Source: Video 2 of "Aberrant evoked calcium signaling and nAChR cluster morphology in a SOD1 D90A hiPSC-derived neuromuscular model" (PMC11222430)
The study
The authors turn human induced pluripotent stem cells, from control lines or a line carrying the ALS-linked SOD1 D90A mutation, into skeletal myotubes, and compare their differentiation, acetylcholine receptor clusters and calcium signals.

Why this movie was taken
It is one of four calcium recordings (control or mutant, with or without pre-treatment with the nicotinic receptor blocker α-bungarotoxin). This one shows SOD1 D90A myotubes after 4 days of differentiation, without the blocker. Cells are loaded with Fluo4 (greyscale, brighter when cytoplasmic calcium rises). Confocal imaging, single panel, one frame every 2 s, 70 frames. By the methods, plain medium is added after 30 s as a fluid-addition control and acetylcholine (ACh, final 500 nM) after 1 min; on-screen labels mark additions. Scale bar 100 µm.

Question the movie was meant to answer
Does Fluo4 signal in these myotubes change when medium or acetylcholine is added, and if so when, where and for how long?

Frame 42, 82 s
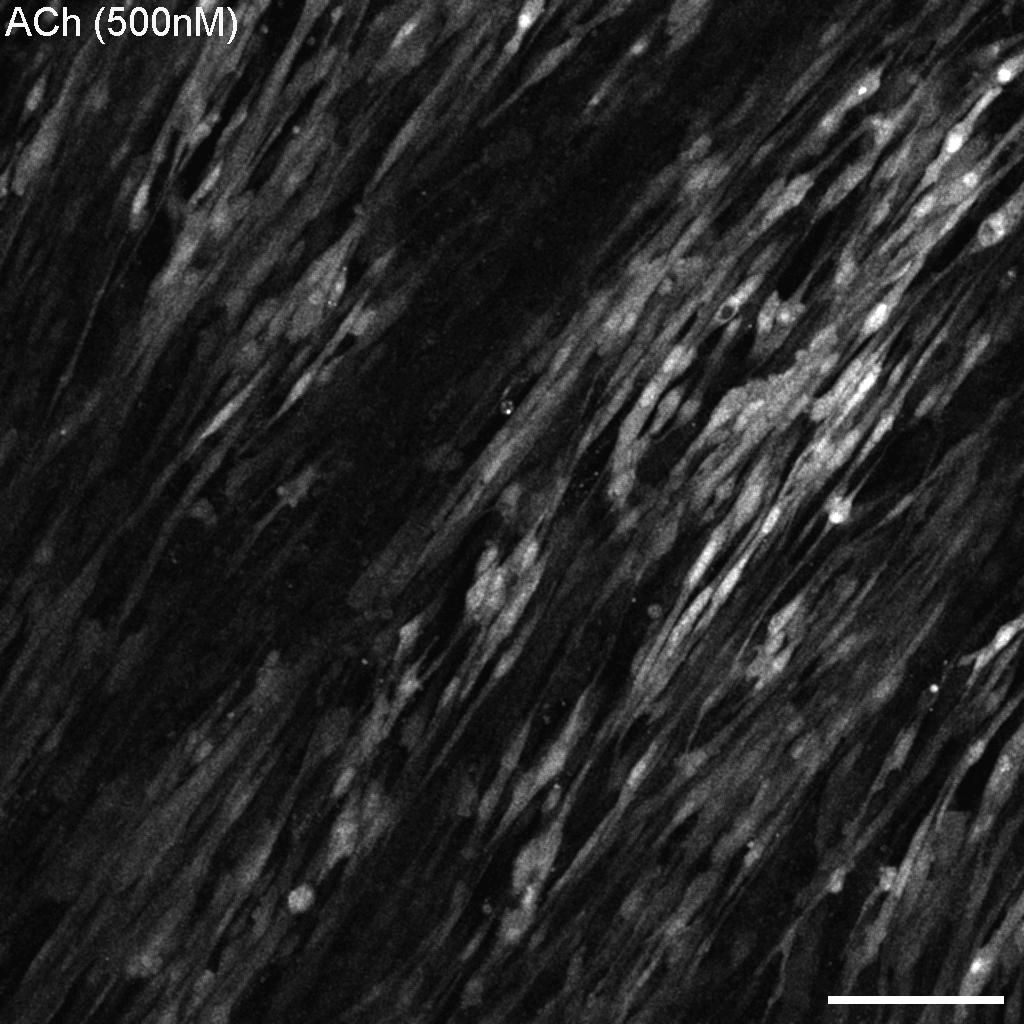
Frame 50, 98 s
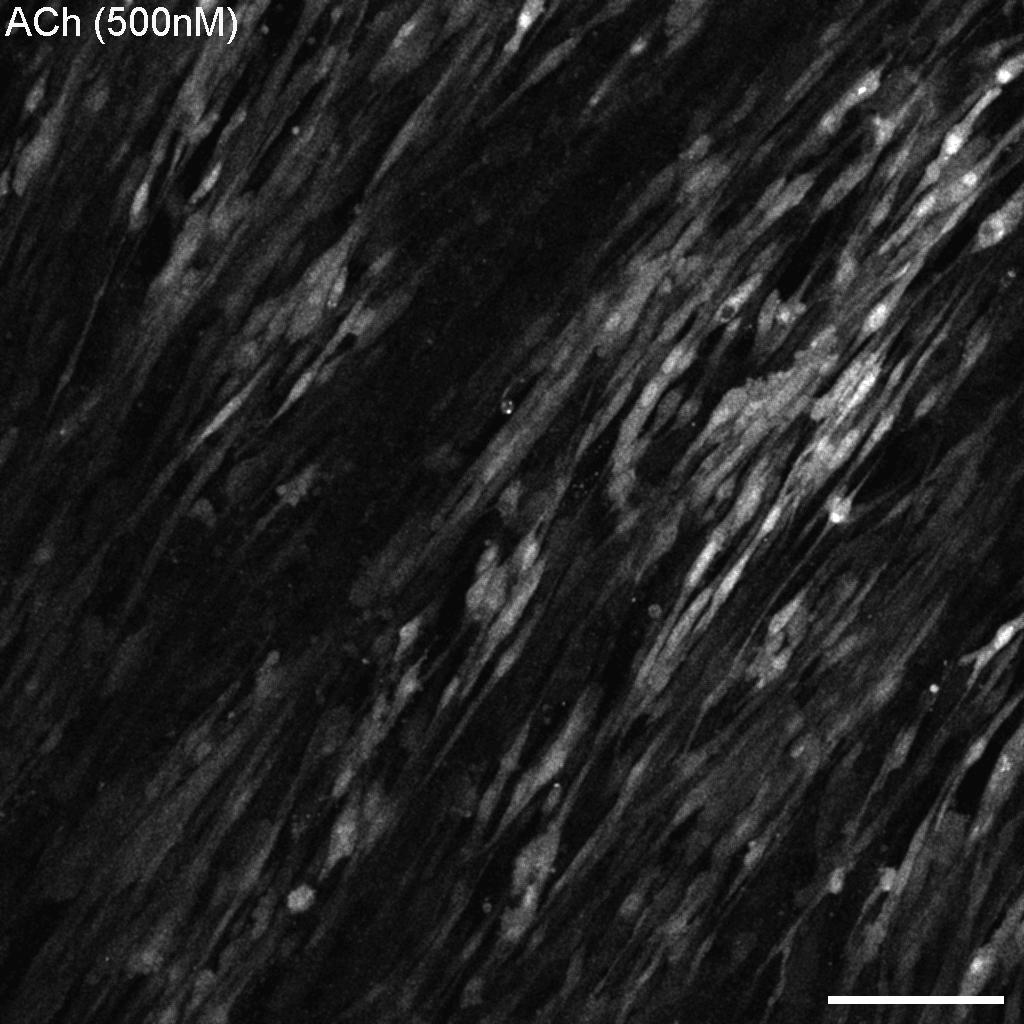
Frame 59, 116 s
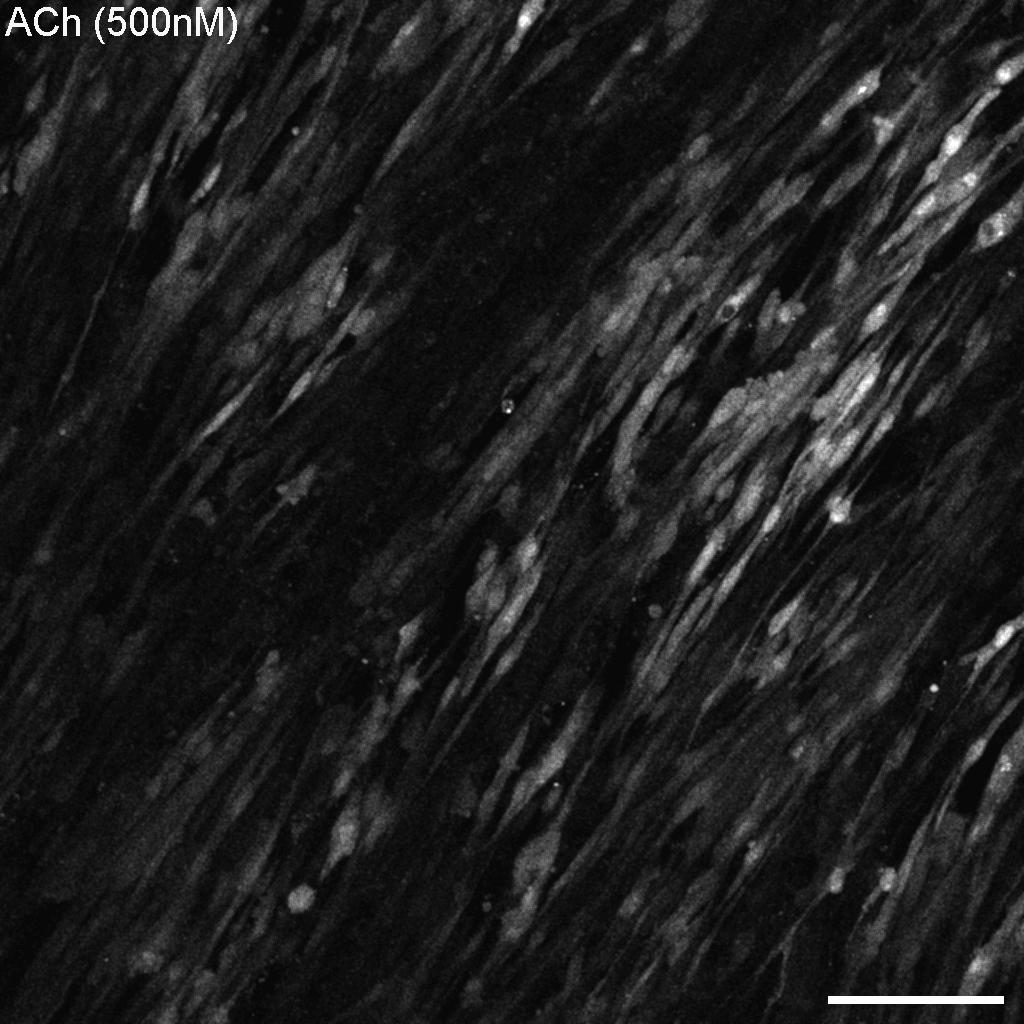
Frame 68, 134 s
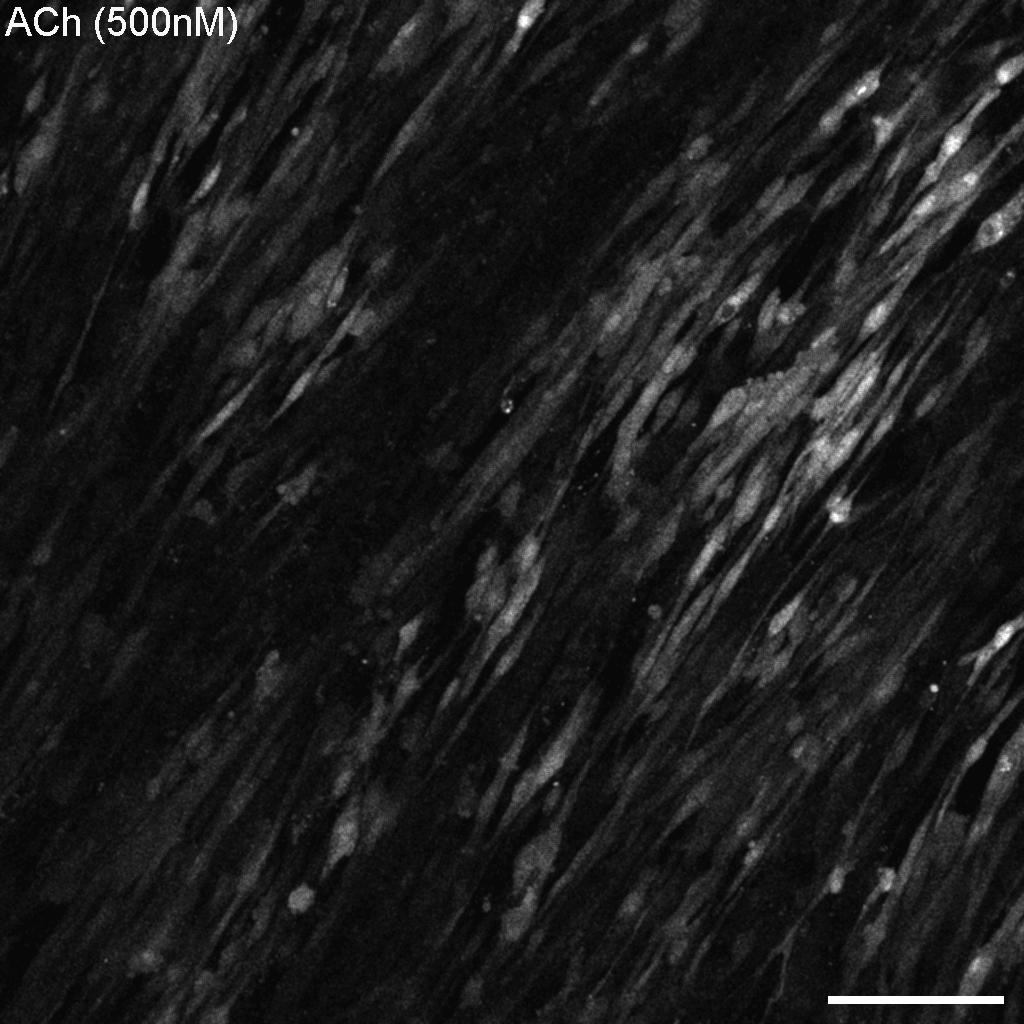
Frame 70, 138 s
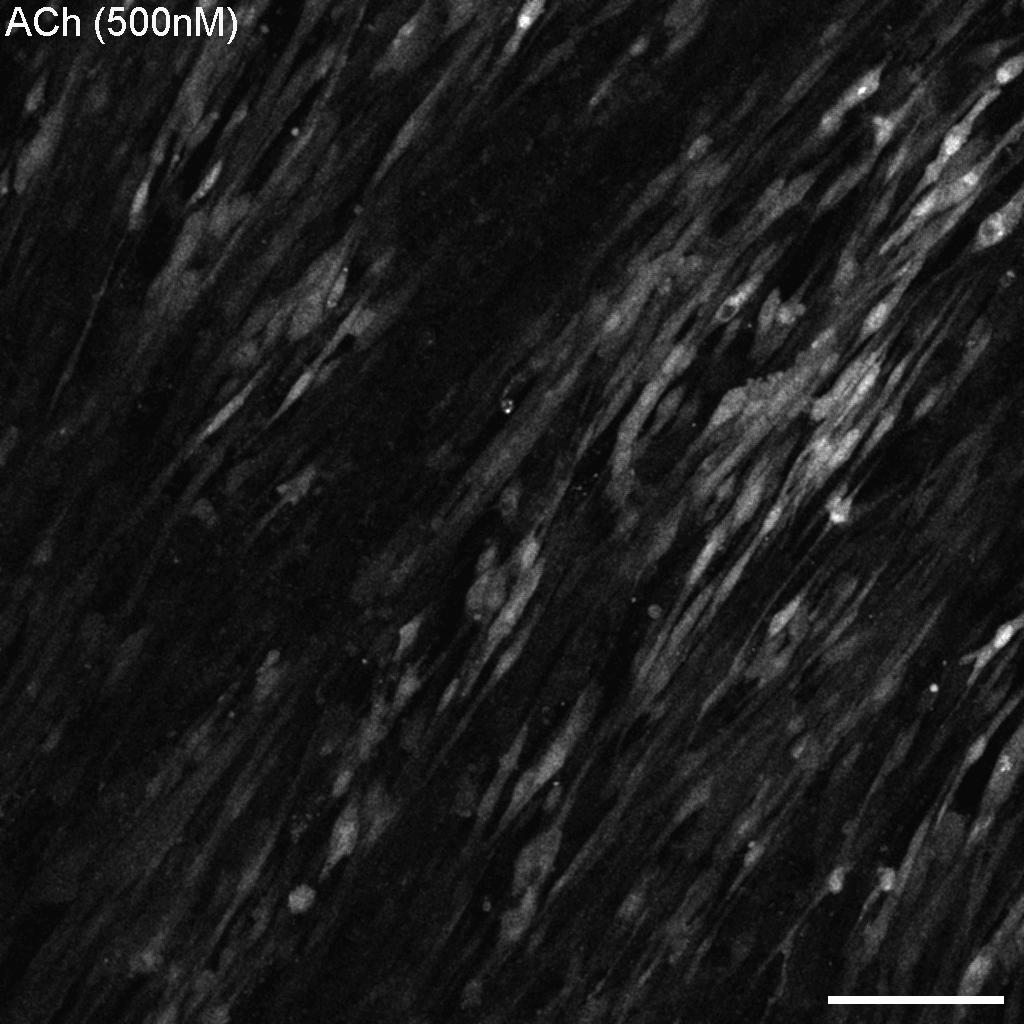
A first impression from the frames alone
A row of similar-sized beads forms on one free edge of the broad fibre and then freezes. The edge is smooth at 62-66 s, bulges slightly by 74 s, carries a row of rounded beads by 86-106 s, and stays beaded to 138 s. The beads sit on the edge facing the open gap, look fairly evenly spaced a few micrometres apart, and grow while Fluo4 falls. Classical blebs retract over tens of seconds to minutes, so a row that arrests without retracting is unusual. It may be membrane buckling over a fibre that shortened and stayed short, arrested blebs on a weakened cortex, or osmotic swelling. The same calcium rise elsewhere mostly left edges smooth, so a free edge or this fibre's own state seems to matter.

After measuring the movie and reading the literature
Muscle-cell edge grows lasting bulges after acetylcholine
After acetylcholine raised calcium in cultured human muscle cells, one smooth fibre edge grew five small rounded bulges over about 40 seconds that shrank only slightly before filming ended, and bulges of a similar kind also appear in the healthy-cell movie.

What cannot be decided comes first. Nothing in these movies tests the cause: no membrane dye, no z-stack, no recording without the Rho-kinase (ROCK) inhibitor and none with contraction blocked. Fibre shortening, the one mechanical test possible, gave conflicting answers: optical flow suggests convergence of about 2 µm, while template tracking shows little at clear landmarks and is erratic on the fibre.

The bulges themselves are real. The upper edge of the broad fibre is smooth just after acetylcholine arrives. It then grows five rounded protrusions, 1.9-4.3 µm high at 106 s. Averaged frames before acetylcholine, including those after medium alone, show an edge as smooth as at 62-66 s (roughness 0.37-0.46 µm, against 1.15 µm later). The field is steady and most debris stays sharp.

The first reading needs narrowing. The bulges are irregular, with gaps of about 5 to 16 µm, and rise one after another between 72 and 88 s. They do not quite freeze: all five lose 6-15% of their height between 106 and 136 s. Only 24-46 s are seen after peak, too short to tell arrest from slow retraction. Nor is the fibre unique. Another cell in the movie becomes lobed, and the healthy control movie shows a round, necked bulge about 11 µm wide that lasts to the end. That speaks against a mutation-specific weakness, though with one field per genotype. Beside it a smaller bulge seems to shrink after 74 s, so retraction is not absent under this protocol. Toxin-treated movies remain untested because the detector failed.

The likeliest account is ordinary blebbing after a calcium rise. The Methods may explain the slow retraction: 10 µM ROCK inhibitor was in the dye loading medium and the acetylcholine solution. Retraction depends on a rebuilt contractile cortex, with RhoA-ROCK active in retracting blebs. This is inference; the same drug should also reduce blebbing, and the shrinking control bulge counts against it. Buckling, channel-driven swelling and early calcium injury remain possible.

The passages read, Figure 2 and the supplement's text do not mention edge shape; the image of Supplementary Figure 1 could not be seen. The nearest opened paper is a bleb review (PMC3989058). What is left as new is small: such bulges after acetylcholine in human iPSC-derived myotubes, in two fields. The practical lead is that ROCK inhibitor in calcium-imaging medium could change how cell shape recovers.

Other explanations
1. Membrane buckling over a shortened fibre, as sole cause (about 15%). For: bulges persist in place. Against: irregular size and spacing, staggered onset, shortening not established, and the control bulge is a necked sphere.
2. Osmotic or volume swelling (about 8%). For: growth over tens of seconds. Against: medium alone leaves the edge smooth and ACh is in the same base medium. Volume gain through open channels is not excluded.
3. Calcium-overload injury with blebs (about 15%, overlaps with the bleb reading). For: irreversible blebs follow calcium entry in other cells. Against: dye is retained, growth stops, heights fall slightly.
4. Focus shift, or small cells or nuclei coming into view (about 7%). Against: debris stays sharp, bulges grow out of the edge with similar brightness.
5. A SOD1 D90A-specific weak cortex (under 5%). Against: larger bulges in the control movie, one field per genotype.
6. Free edge as the deciding factor: untested. One other edge in this movie stays at 0.64-0.74 µm throughout; packed edges would hide bulges.

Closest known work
Nearest opened: PMC3989058 (review, passages): blebs are pressure-driven, grow and stall, a new contractile cortex drives retraction, and stabilised blebs without significant retraction occur in migrating cells. Same: rounded bulges that stall. Differs: not muscle, no agonist.
PMC6733836 (passages): silver causes calcium entry, then irreversible bleb growth in glioma cells. Same order of events; differs: toxic agent, continuous growth.
PMC7817837 (passages): calcium high inside expanding blebs, RhoA-ROCK in retracting ones; tumour cells with cycling blebs.
Not opened (abstracts only): PMC5454083, GnRH makes ROCK-dependent blebs within about 2 min; PMC13705572, calcium changes and hypercontracture in cardiomyocytes with venom phospholipase.
Left as new: such bulges after ACh in human iPSC-derived myotubes, seen in two fields. Ten title/abstract searches, including checks, found no direct match; that is a weak test.

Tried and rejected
Automatic counting of new bright spots: 133-159 per movie after ACh but also 80-157 before ACh, and only one target bulge caught; unspecific, so toxin movies are untested. Hand-drawn edges in toxin movies and on long fibres gave 1.1-2.3 µm from the start because of poor placement; not used. Template tracking on the fibre was erratic and did not confirm shortening. Single-frame pre-ACh roughness was noise-limited, replaced by averages. Claims dropped: even spacing, complete freezing, a special fibre, a mutation-specific effect, and shortening as shown.

